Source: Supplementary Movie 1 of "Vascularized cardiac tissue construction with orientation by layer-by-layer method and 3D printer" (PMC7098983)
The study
The authors build 3D human cardiac tissue from cardiomyocytes derived from induced pluripotent stem cells (line 253G1) mixed 3:1 with normal human cardiac fibroblasts. Each cell is coated with thin fibronectin-gelatin films so that cells pile up into a multilayered tissue. The shape of the tissue is set by a 3D-printed frame of a thermoresponsive gel (hydroxybutyl chitosan), and they test how shape affects the tissue.

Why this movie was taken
It is the original recording of the tissue grown in a long, narrow rectangular frame (about 1.5 x 15 mm). A companion movie shows the comparison tissue, grown without such a frame in a 24-well culture insert. The movie is unstained, live phase contrast, in greyscale; there are no fluorescent markers. Single panel, with black side borders. Scale bar 100 µm. No clock is printed, and the frame interval and culture day of the recording are not stated. Recordings like this were used for particle image velocimetry, which measures local speed and direction of movement.

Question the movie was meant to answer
Does the tissue surface move, and if so, where, in what direction and with what timing across the field?

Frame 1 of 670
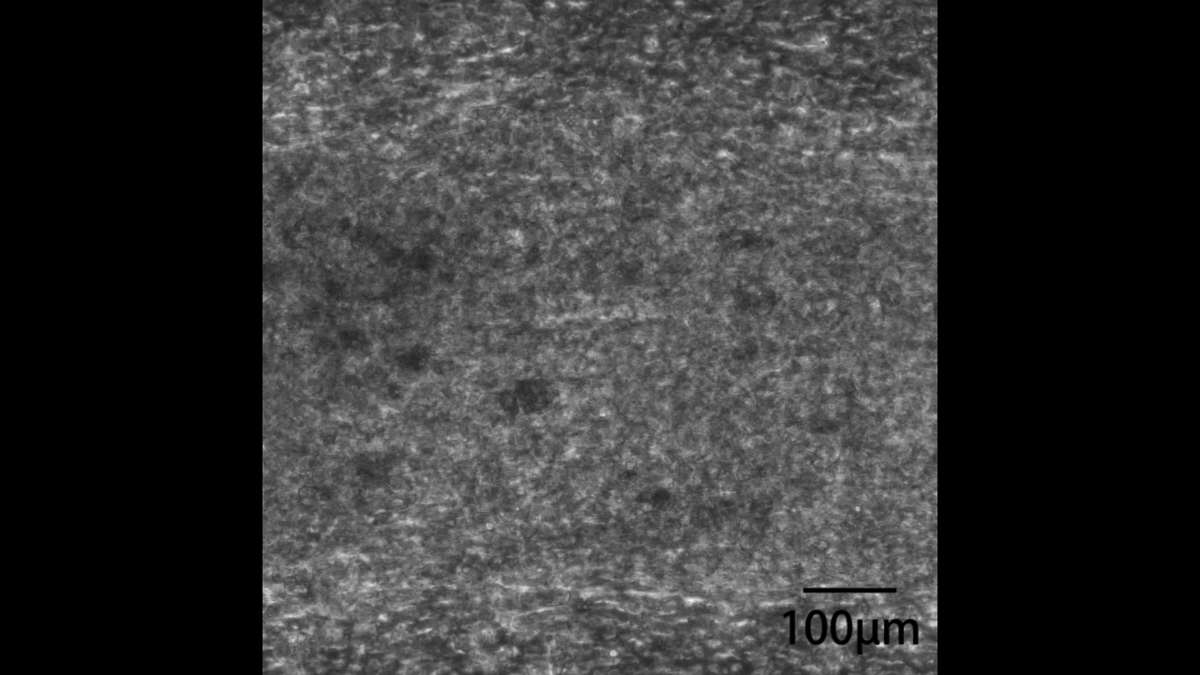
This is a packed, multilayered sheet of human heart cells: iPSC-derived cardiomyocytes, which generate the force, mixed with cardiac fibroblasts, which make and pull on matrix. The fibronectin-gelatin coats give integrins a ready-made matrix, so the cells adhere on top of one another. In cardiac tissue generally, an action potential spreads through gap junctions, calcium enters and triggers further release from the sarcoplasmic reticulum, and sarcomeres shorten; calcium removal then lets the tissue relax. Shortening follows the myofibrils, so a narrow frame that aligns cells could give the beat a preferred direction. The movie tests whether the surface moves, along which axis, and whether distant regions move together.

Here the tissue is confluent, with no gaps across roughly 0.7 mm. Cells overlap so heavily that few outlines can be followed, as expected of a thick tissue. Toward two opposite sides, elongated cells or matrix fibres run roughly parallel to one another, probably along the frame's long axis, while the middle is more granular with less obvious orientation. The dark patches there are probably denser or thicker cell clusters. Phase contrast cannot separate cardiomyocytes from fibroblasts, and one frame cannot show whether the tissue is resting or mid-contraction; it serves as the reference position for later displacement.

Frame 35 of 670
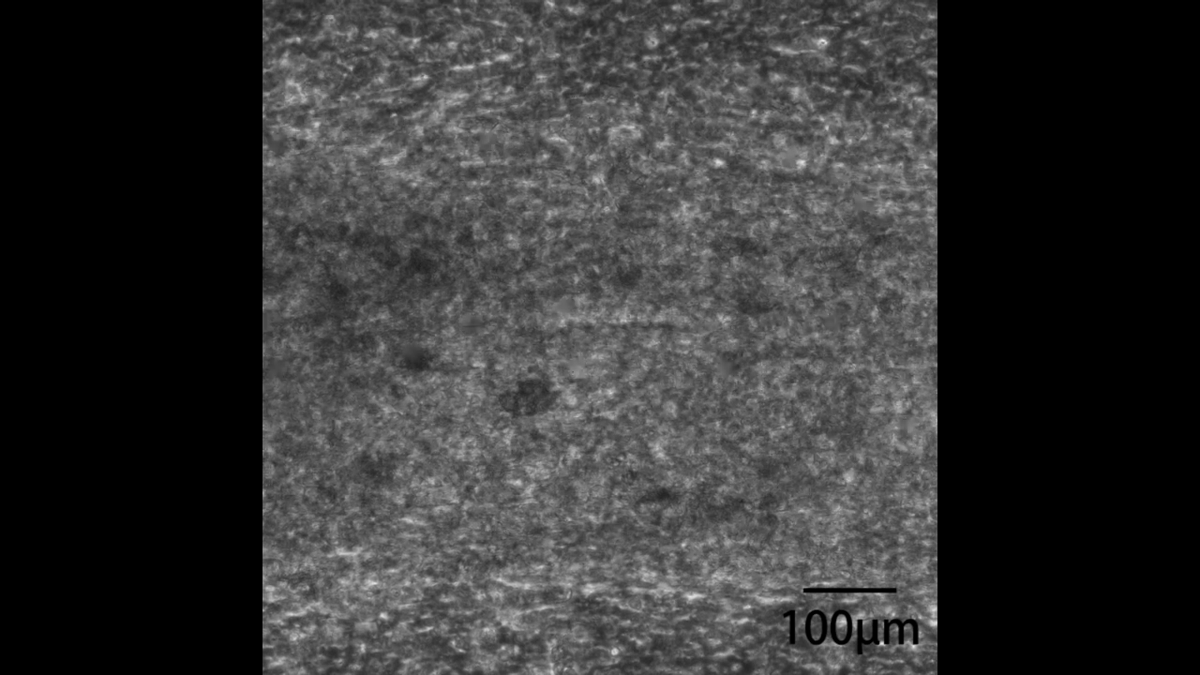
The tissue ends a rest phase and contracts for the first time in the recording, probably a heartbeat. The cells hold still through frame 27, are already moving at frame 29, and by frames 33–35 the displacement is levelling off. An abrupt start after quiet, shared by the whole field, fits electrically coupled cardiomyocytes shortening as their calcium rises; fibroblast traction or migration would normally creep. Without a frame interval, I can't give its speed.

The displacement is uneven and oblique. Cells in a band along one flank move about 10 µm inward and about 4 µm along the presumed long axis, while the opposite flank's cells move 2–3 µm the other way, also toward the middle, and the dense central cluster shifts only 2–3 µm. The tissue between the two bands therefore shortens by roughly 2–3% across the long axis but hardly along it, perhaps because the strip is held lengthwise. The outermost part of the active flank follows less and is stretched. Some central texture also changes, suggesting that layers tilt or thicken. Pull from tissue contracting outside the field remains possible, and only recoil to the starting position would confirm a beat.

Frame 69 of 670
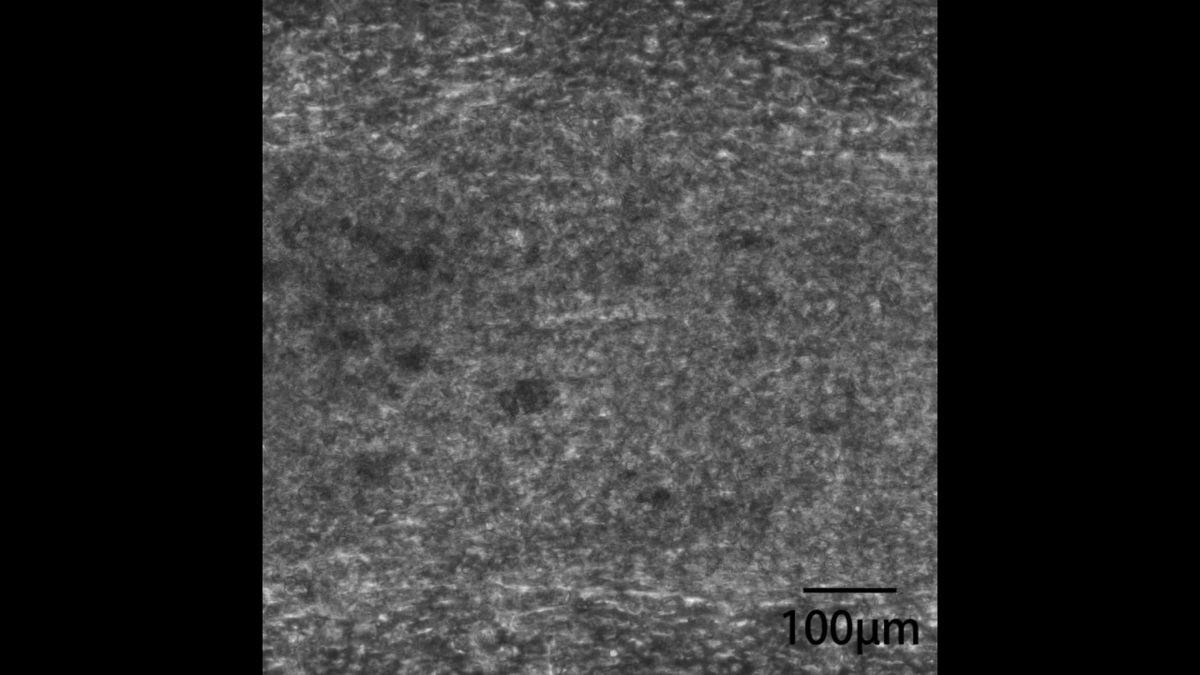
The tissue relaxes and then rests, which strongly supports reading the earlier shift as a heartbeat. Cells in the active band slide back outward by about 9 µm, retracing the path they took in, and the opposite flank's cells return by 2–3 µm at the same time. Most of this recoil is done by frame 45; the last half micrometre or so settles by frame 69. Migration or fibroblast traction would not reverse so quickly. Underneath, SERCA pumps and sodium-calcium exchange are probably clearing calcium so that crossbridges detach, while titin and matrix deformed by the shortening push and pull the cells back.

The central cluster moves back only 2–3 µm, as expected where pulls from both sides nearly balance. Two bright cell bodies at the outer margin of the active flank stay put while the tissue around them slides several micrometres, perhaps because they lie in another layer or are anchored. Clusters and bright spots in the adjoining tissue sharpen as it relaxes, consistent with layers returning to focus. Relaxation takes about 7 frames from 90% to 10% of peak, against about 4 for the rise, and slower relaxation is usual in heart muscle.

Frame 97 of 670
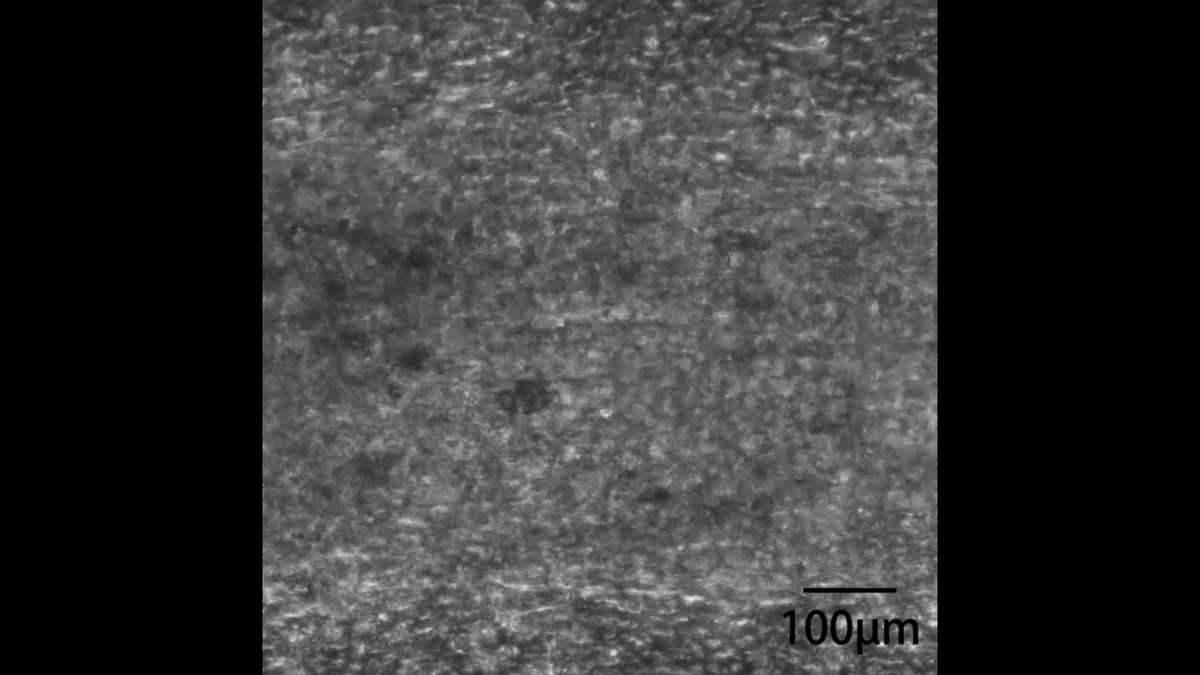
The tissue stays at rest for most of this interval and then starts its second contraction. Cells hold their positions through frame 95, and by frame 97 the band beside the previously active flank has already moved about 3.5 µm inward, a third of the first beat's excursion. Onsets in frames 27–29 and 95–97 make the cycle roughly 68 frames, with no visible movement for more than two thirds of it. One interval cannot establish a steady rhythm.

During that rest, iPSC-derived cardiomyocytes typically drift toward threshold through pacemaker current and spontaneous calcium release. Here the trigger could be such a cell, inside or outside the field, or external pacing, which isn't mentioned.

The largest movement returns to the same flank, with the same oblique direction, and the opposite flank has begun moving about 1 µm toward the middle in the same step. Both sides therefore start together, and local mechanics or anchorage seem to recur from beat to beat. Fine detail is smeared at frame 97, so I can't separate sliding from tilting out of focus.

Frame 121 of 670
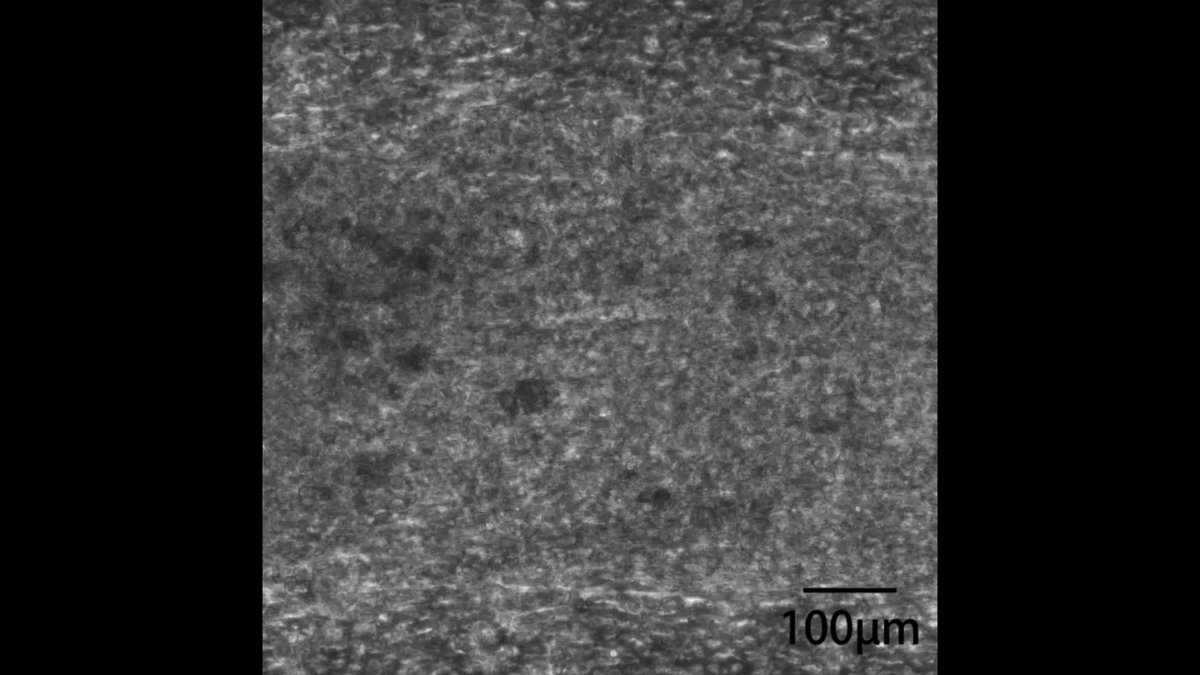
The tissue completes a second contraction and relaxes, so the first movement was not a one-off. From its onset near frame 97, the active band reaches about 9.5 µm by frame 101, stays there through frame 105, is halfway back by frame 109, and by frame 113 is within 1 µm of rest, where it settles by frame 121. The beat lasts about 17 frames, much like the first. Such repeatability suggests a stereotyped calcium transient: release recruits crossbridges, activation is briefly sustained, and reuptake lets elastic elements restore the layers.

The opposite flank's cells again move 2–3 µm inward and back, so both sides converge, and the large central cluster, near the meeting point, shifts only 2–3 µm. Its small movement need not mean weak contraction, because the tissue around it also shortens across the long axis. Past that cluster, a smaller one looks flatter during contraction and rounder at rest, consistent with this compression, with tilt, or with thickening as the area shrinks. No travelling front is visible, but fast conduction could outrun this sampling.

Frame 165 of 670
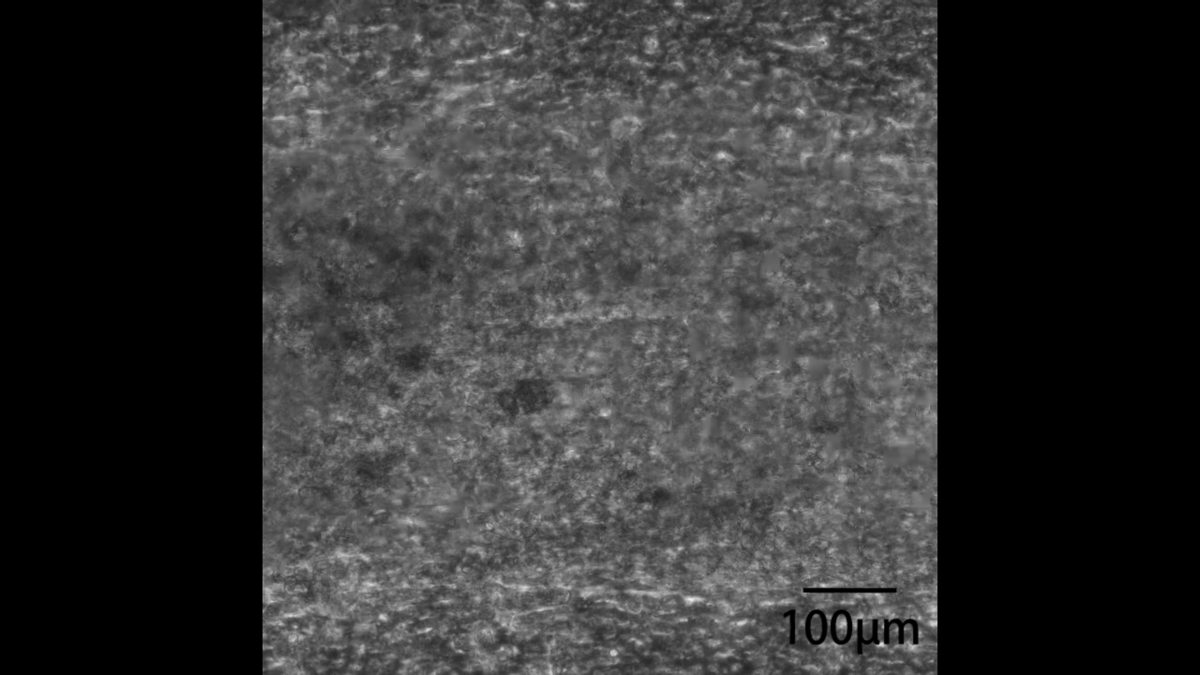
The tissue sits through another long diastole and then starts its third contraction, on schedule. Cells and clusters hold the same positions from frame 121 through frame 163, apart from a fraction of a micrometre of late settling, so I see no extra beat and no fibroblast-driven creep. At frame 165 shortening has only just begun: the active band has moved about 2 µm inward and the opposite flank about half a micrometre toward it. Onsets at frames 27–29, 95–97 and 163–165 give two cycles near 68 frames. That supports a steady rhythm, probably one dominant pacemaker site capturing the coupled cells; regular external pacing would look the same.

The movement appears along the whole visible length within one sampling step. In control human iPSC-cardiomyocyte monolayers, conduction of about 9–11 cm/s (PMC7844414) would cross 0.7 mm in less than 10 milliseconds, so near-synchrony is expected and the pacemaker's location stays hidden. The central cluster has not visibly moved yet.

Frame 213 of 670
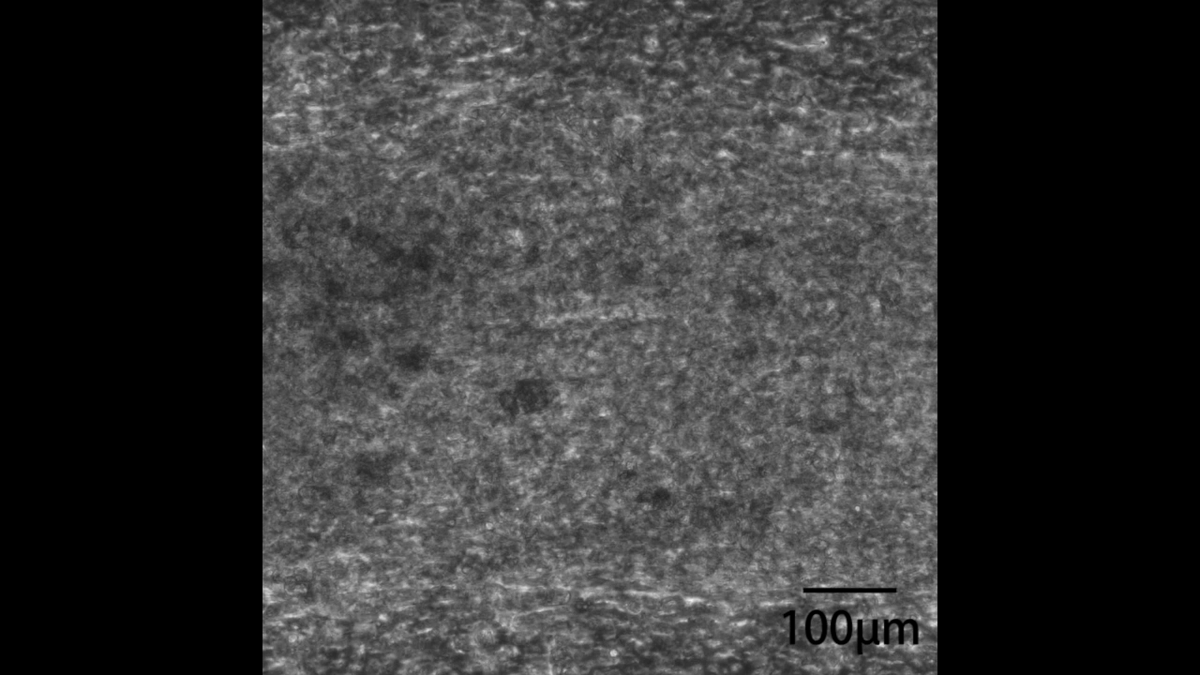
The tissue completes its third contraction and returns to diastole. The active band goes from about 2 µm of displacement at frame 165 to a peak near 10 µm at frame 171: streaks from the flank slide inward, a bright spot nearer the middle dims and moves with them, and the smaller cluster past the centre flattens. By frame 181 only about 1 µm of displacement is left, and from frame 189 to 213 the cells settle through the last half micrometre.

The contracted phase lasts about 18 frames, consistent with the earlier beats. Landmarks return to the same places, so deformation is essentially elastic: once calcium falls and crossbridges detach, titin and matrix probably restore the shape. The opposite flank again moves 2–3 µm toward the middle, and the large central cluster shifts by about as much along the long axis. The pattern of a large excursion on one side and a small one on the other is thus stable, as differences in anchorage, stiffness or cardiomyocyte content would make it. If the rhythm holds, the next beat should start near frames 231–233.

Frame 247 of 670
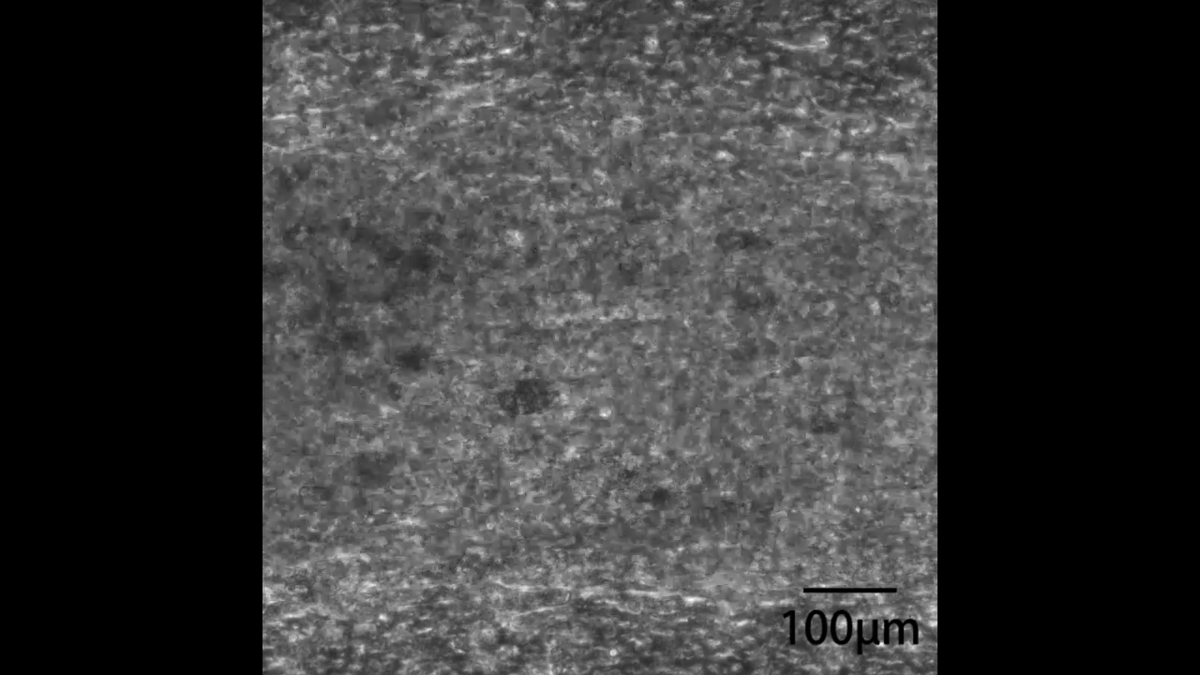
The tissue fires a fourth beat on schedule and has largely relaxed by the end of the interval. Cells hold their diastolic positions through frame 231, are displaced by nearly half at frame 233 and are at peak, about 9.6 µm, by frame 237. Three successive cycles of about 68 frames strengthen the case for one stable pacemaker, though external pacing remains possible.

The contraction again draws the streaked tissue beside the active flank obliquely inward and the opposite flank 2–3 µm toward it, while the large central cluster shifts little. A bright spot nearer the middle dims and moves about 5 µm, and the smaller cluster past the centre flattens, so deformation reaches across the middle; layers probably also tilt or change depth. Displacement is still near its peak at frame 241, halfway back by about frame 244 and down to just over 1 µm at frame 247. The main recoil takes about 7 frames against 4 for the rise, so relaxation is the slower phase. Calcium clearance and elastic recoil are the likely causes.

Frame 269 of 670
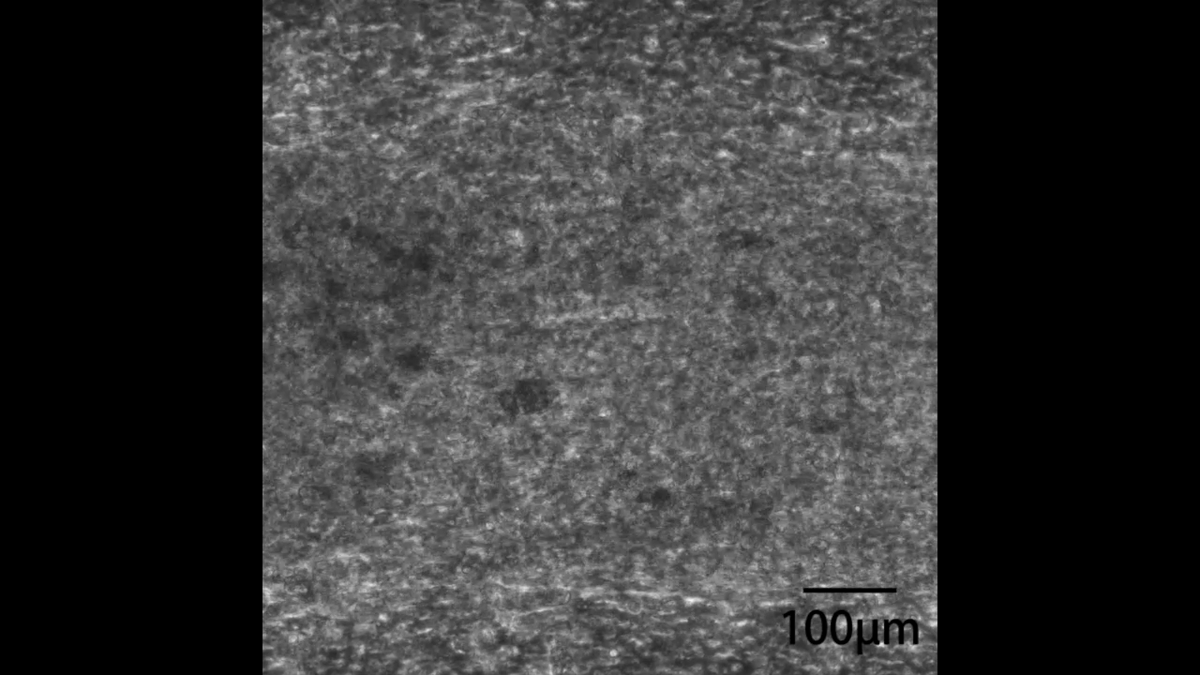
The tissue stays in diastole, with no new beat, but it finishes relaxing slowly. The fast recoil had left the active band about 1.3 µm short of rest at frame 247; this falls below 1 µm within two frames and then fades to about 0.1 µm by frame 269. The same slow tail follows each of the earlier beats. In human iPSC-cardiomyocyte sheets, relaxation also has fast and slow phases, and the slow one has been linked to calcium extrusion by sodium-calcium exchange (PMC7511828); a viscous matrix could do the same here. The clusters, the bright spot and the streaks otherwise keep their places.

Quiet this soon after a beat is expected if calcium is nearly back at resting levels and few crossbridges are attached. There are no visible aftercontractions, which in other cardiac preparations can follow spontaneous calcium release from an overloaded sarcoplasmic reticulum, though small or out-of-focus ones could be missed. Pacemaker current and calcium cycling are probably carrying a trigger cell back toward threshold unseen. A steady rhythm would put the next onset near frames 298–304.

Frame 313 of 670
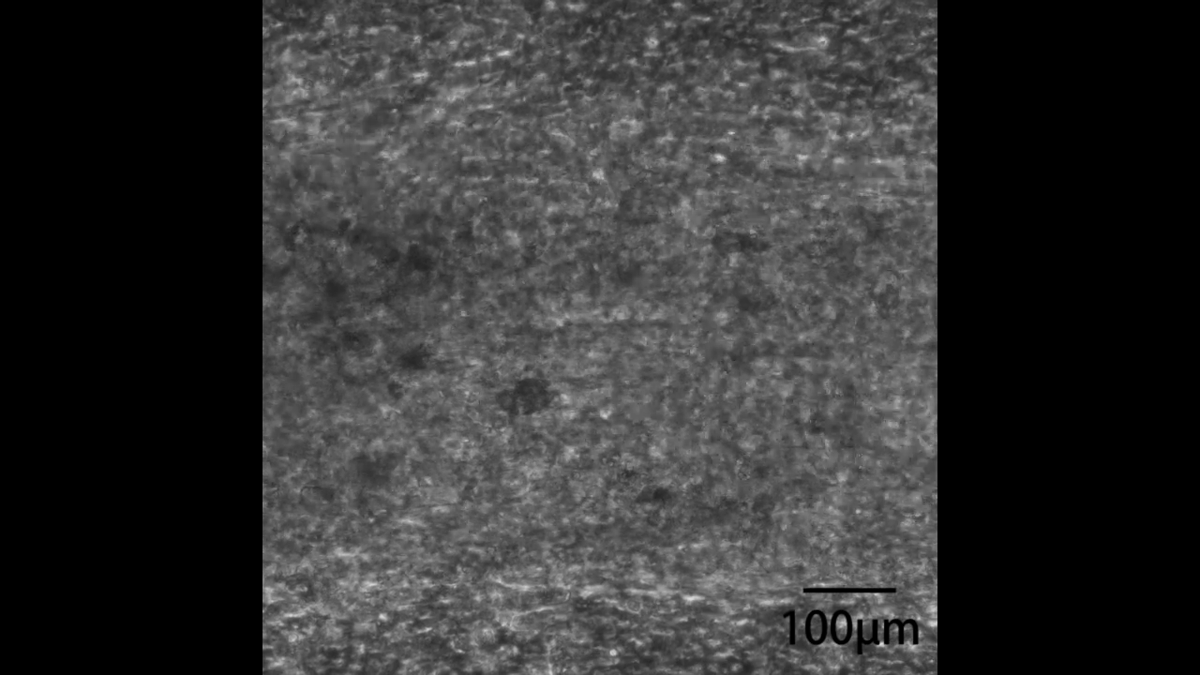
The tissue fires a fifth beat on schedule and is about halfway through relaxing at frame 313. Cells keep their diastolic positions through frame 299, are moving at frame 301 and peak near 10 µm at frame 307, consistent with the predicted onset. Across four cycles the average is 68 frames, with no extra or missed beat seen, so one dominant pacemaker or external pacing still fits best.

The active band and the middle deform again and the opposite flank moves 3 µm toward them, while the large central cluster shifts only 2–3 µm. A thin bright streak running along the presumed long axis stays bright but is carried 3–5 µm inward, and a dark edge sharpens along its inner side. In phase contrast, such a change suggests that layers alter depth or tilt as they shorten. At frame 313 the band is still displaced by about 4.4 µm, the bright spot nearer the middle is still dim and the smaller cluster still looks flattened, as falling calcium and crossbridge detachment let elastic elements restore the tissue.

